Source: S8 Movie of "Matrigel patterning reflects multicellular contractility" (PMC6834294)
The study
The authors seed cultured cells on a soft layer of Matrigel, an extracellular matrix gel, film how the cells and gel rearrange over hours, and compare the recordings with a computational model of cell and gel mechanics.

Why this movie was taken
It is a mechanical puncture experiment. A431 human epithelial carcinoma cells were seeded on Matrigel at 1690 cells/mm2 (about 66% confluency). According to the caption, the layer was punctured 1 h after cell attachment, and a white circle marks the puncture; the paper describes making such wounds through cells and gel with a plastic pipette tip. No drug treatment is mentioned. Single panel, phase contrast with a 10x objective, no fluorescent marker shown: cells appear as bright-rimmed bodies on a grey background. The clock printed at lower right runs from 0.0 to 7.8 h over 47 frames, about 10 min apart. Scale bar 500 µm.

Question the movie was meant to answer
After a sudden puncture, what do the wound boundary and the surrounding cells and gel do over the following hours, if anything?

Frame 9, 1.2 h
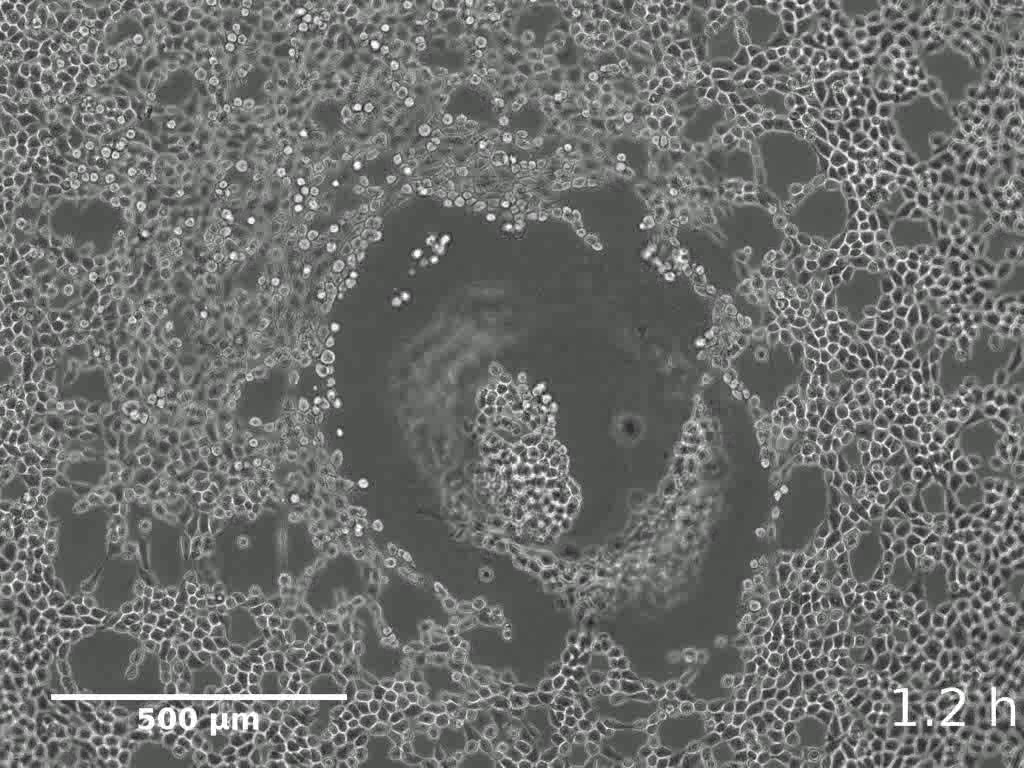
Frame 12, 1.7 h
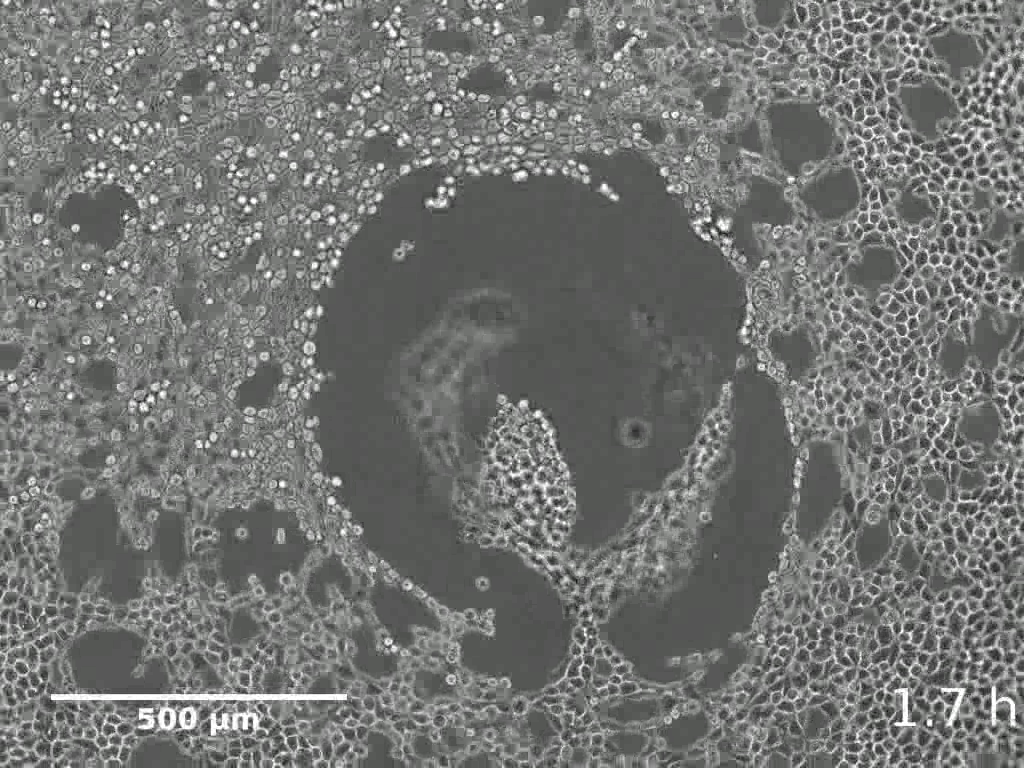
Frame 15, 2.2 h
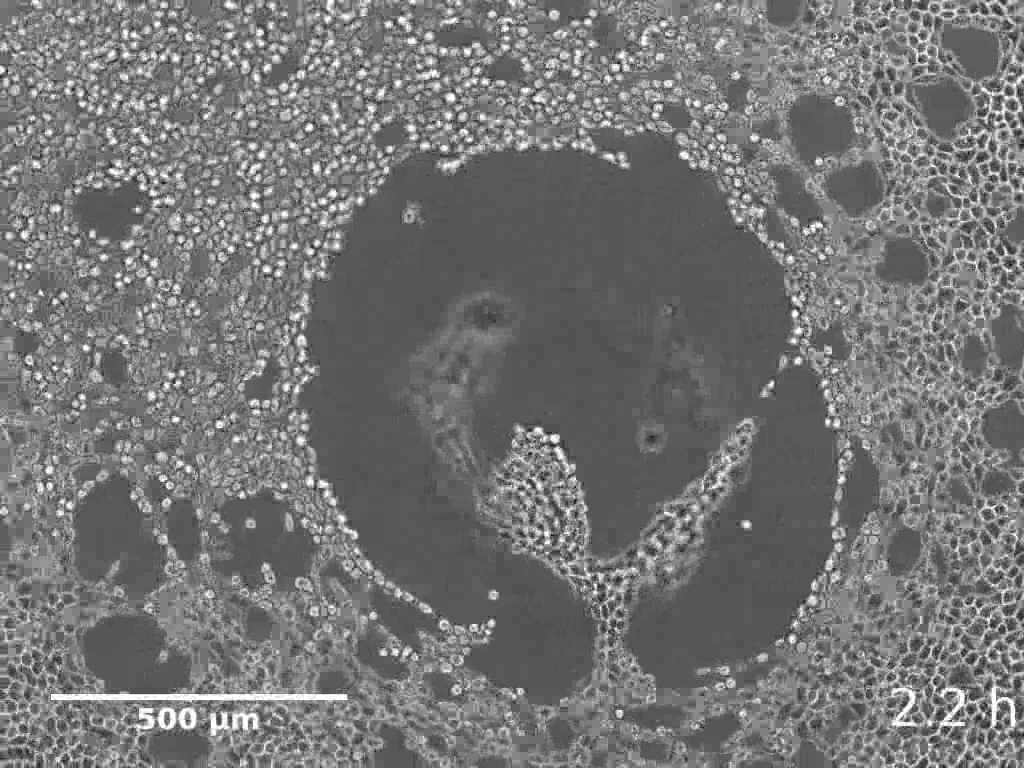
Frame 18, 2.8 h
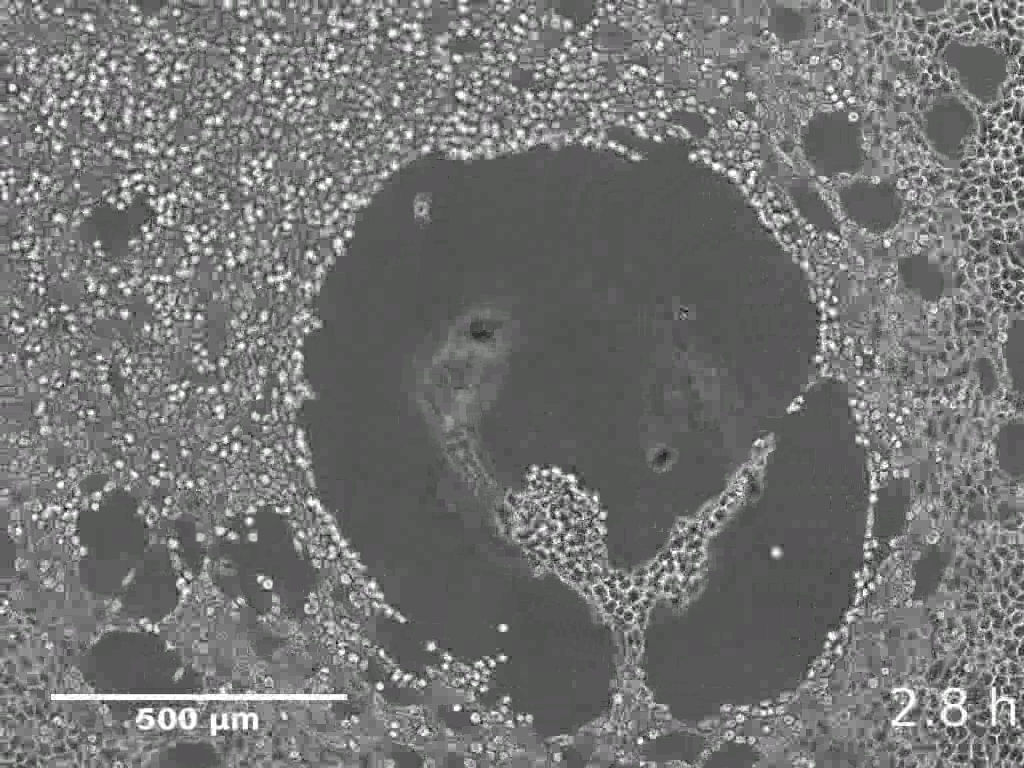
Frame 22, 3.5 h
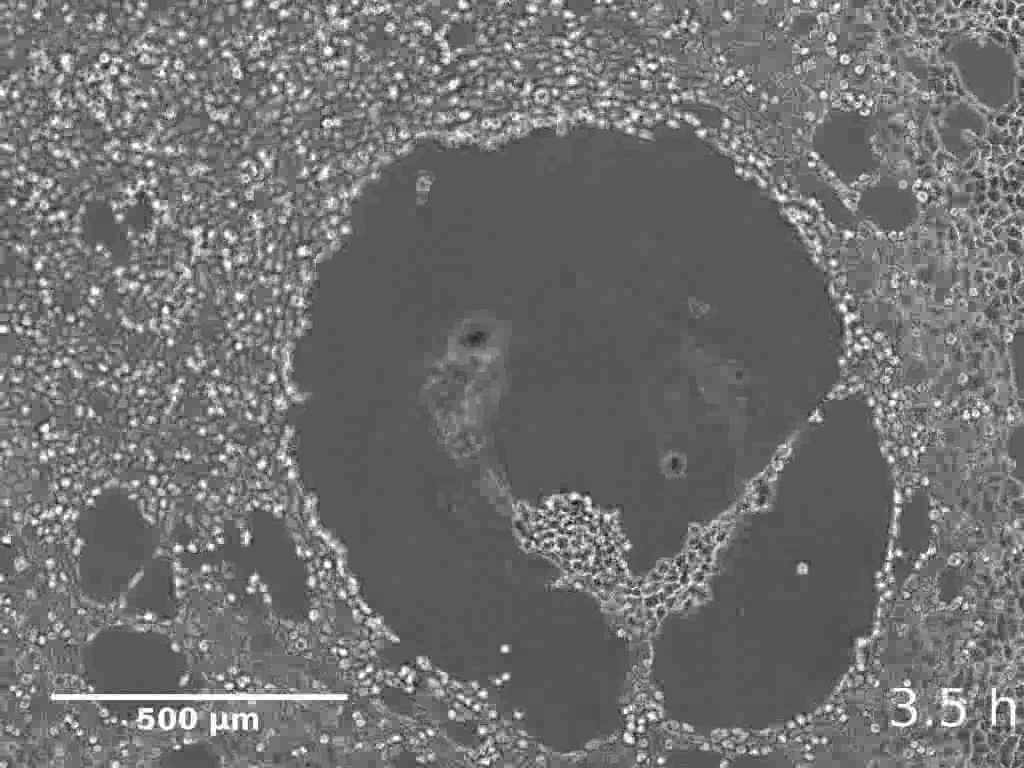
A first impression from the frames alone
A change of tissue state spreads outward from the rim, faster than the rim itself retracts. Seen: at 1.2 h the right-hand sheet is crisp cobblestone almost up to the cut. By 1.7 h a band behind the rim is low in contrast with indistinct borders. By 2.2-2.8 h the boundary between this band and the cobblestone has moved far to the right, and bright round cells then dot the altered zone. By 3.5-3.8 h cobblestone is left only near the far edge and upper right. By eye from the scale bar, the boundary advances about 200-300 µm in roughly 1 h while the local rim moves about 100-150 µm, so it is not simply carried by the rim. Inference: it could be a compaction front, a wave of loss of spreading or matrix attachment, or gel thickening that lifts cells out of focus. The notes describe crowding and bright cells but not an ordered front. Focus is the main alternative.

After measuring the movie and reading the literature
Spreading altered band is probably a focus effect
A band of altered-looking cells does spread outward from the wound, but a band that looks the same spread through the same dish before the wound and vanished within one frame, so a non-flat cell layer shifting through focus is the likeliest cause, although the deciding focus test was never filmed.

In this single puncture movie, a zone of indistinct cells with bright round bodies spreads through the sheet right of the wound. Between 1.8 and 2.8 h its boundary advances about 206 µm while the rim retracts about 126 µm, and it passes through tracked tissue. The observation stands.

Whether the tissue itself changes is another matter. The direct test, a z-stack or a focus log, does not exist. The next best test is the hour before wounding. In frames 2-5 the same look appears at the centre and expands about 290 µm in about 0.4 h, with almost no strain. At frame 6, 289 of 312 altered grid points drop below threshold, while 46 of 54 holes in the sheet stay in place. Cells that had rounded up or detached would hardly all recover in one frame. A corrected focus would explain it; that cause is inferred, not seen.

A second test gave a mixed answer. If both fronts trace the contours of one uneven surface, frame 5 should predict where the later front arrives. Over the whole field it does (partial correlation -0.73, n = 213), but an up-down flipped map still gives -0.51, so much of this is a left-right difference. Within the right sheet it fails: frame 5 has almost no predictive value (-0.10, n = 72), while distance from the wound does (0.61). This counts against a pure focus reading and I have lowered its probability to about 70%. Few right-hand places were altered in frame 5, and the wound lies inside that earlier zone, so a dome and a wound effect are hard to tell apart here.

The other movies do not reproduce an outward front: 0 of 3. S6 has two zones from the start, but its altered zone shrinks before the whole field turns altered, and S3 changes gradually without a front. The altered look is therefore not specific to wounding, nor proven to be focus everywhere.

There is real mechanics in the sheet. Radial strain reaches about -0.16 to -0.18 by 2.1 h, falling smoothly away from the rim, as expected when tense gel is cut. It could contribute through crowding or height, and the near-wound band is altered from the first wounded frame.

The source paper uses this experiment for wound speed and area. Fig 6A shows the granular bright cells unmarked. The nearest opened paper on edge-driven waves reports velocity waves, not a change of look. I conclude that a focus effect is the likeliest main cause in this one sheet, with a height or compaction response still open.

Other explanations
- Gel height or thickness change caused by the puncture, carrying cells through focus: 15%. For: distance to wound predicts onset in the right sheet. Against: the pre-puncture front needs no wound. Needs z-stacks; not run.
- Compaction front: 10%. For: the same distance result; radial strain about -0.16 to -0.18 by f14 and -0.23 by f17 in the mid zone. Against: displacement falls smoothly with no visible step at the boundary; far-left area strain (-10%) is similar though that sheet turns altered earlier. Cell density was not counted.
- Wave of rounding, detachment or maturation: 4%. For: unpunctured S6 turns altered over the whole field and stays so. Against: the same look disappeared in one frame at f6. Needs a membrane or matrix marker; not available.
- Video compression alone: under 1%. f5 shows the zones without blocks.

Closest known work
Nearest opened:
- PMC6834294 (source, opened in passages): same movie; wound expansion under tension. Left over: the unreported optical front, which I attribute mainly to focus.
- PMC5990758 (opened, passages): velocity waves travelling back from a migrating epithelial edge, about 10 µm/min. Same: a signal moving inward from a free edge. Differs: velocity, not appearance; no puncture.
- PMC4571640 (opened, passages): MDCK sheets deform Matrigel into 3D shapes. Same: contractile deformation that could change height. Differs: no puncture or front.
Not opened: PMC7235313 (abstract only), modelled polarisation wave.
Nothing is left as established new biology.

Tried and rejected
- My earlier statement that distance to the wound predicts nothing holds only for the pooled field; it fails within the right sheet and is withdrawn there.
- My earlier statement that S6 repeats the finding is withdrawn: it shows zones, not an outward front.
- Unmasked skewness exaggerated the front near the rim and clock text; masked in a check. The onset correlations still use the unmasked map, away from rim and text.
- Whole-field Laplacian contrast did not separate zones.
- Patch matching across f5-f6 gave low scores (0.31-0.61 over f4-f6), so hole overlap was used instead.
- S9 was not measured; its panels are small mosaics. Cell density was not counted because blocks hide borders.

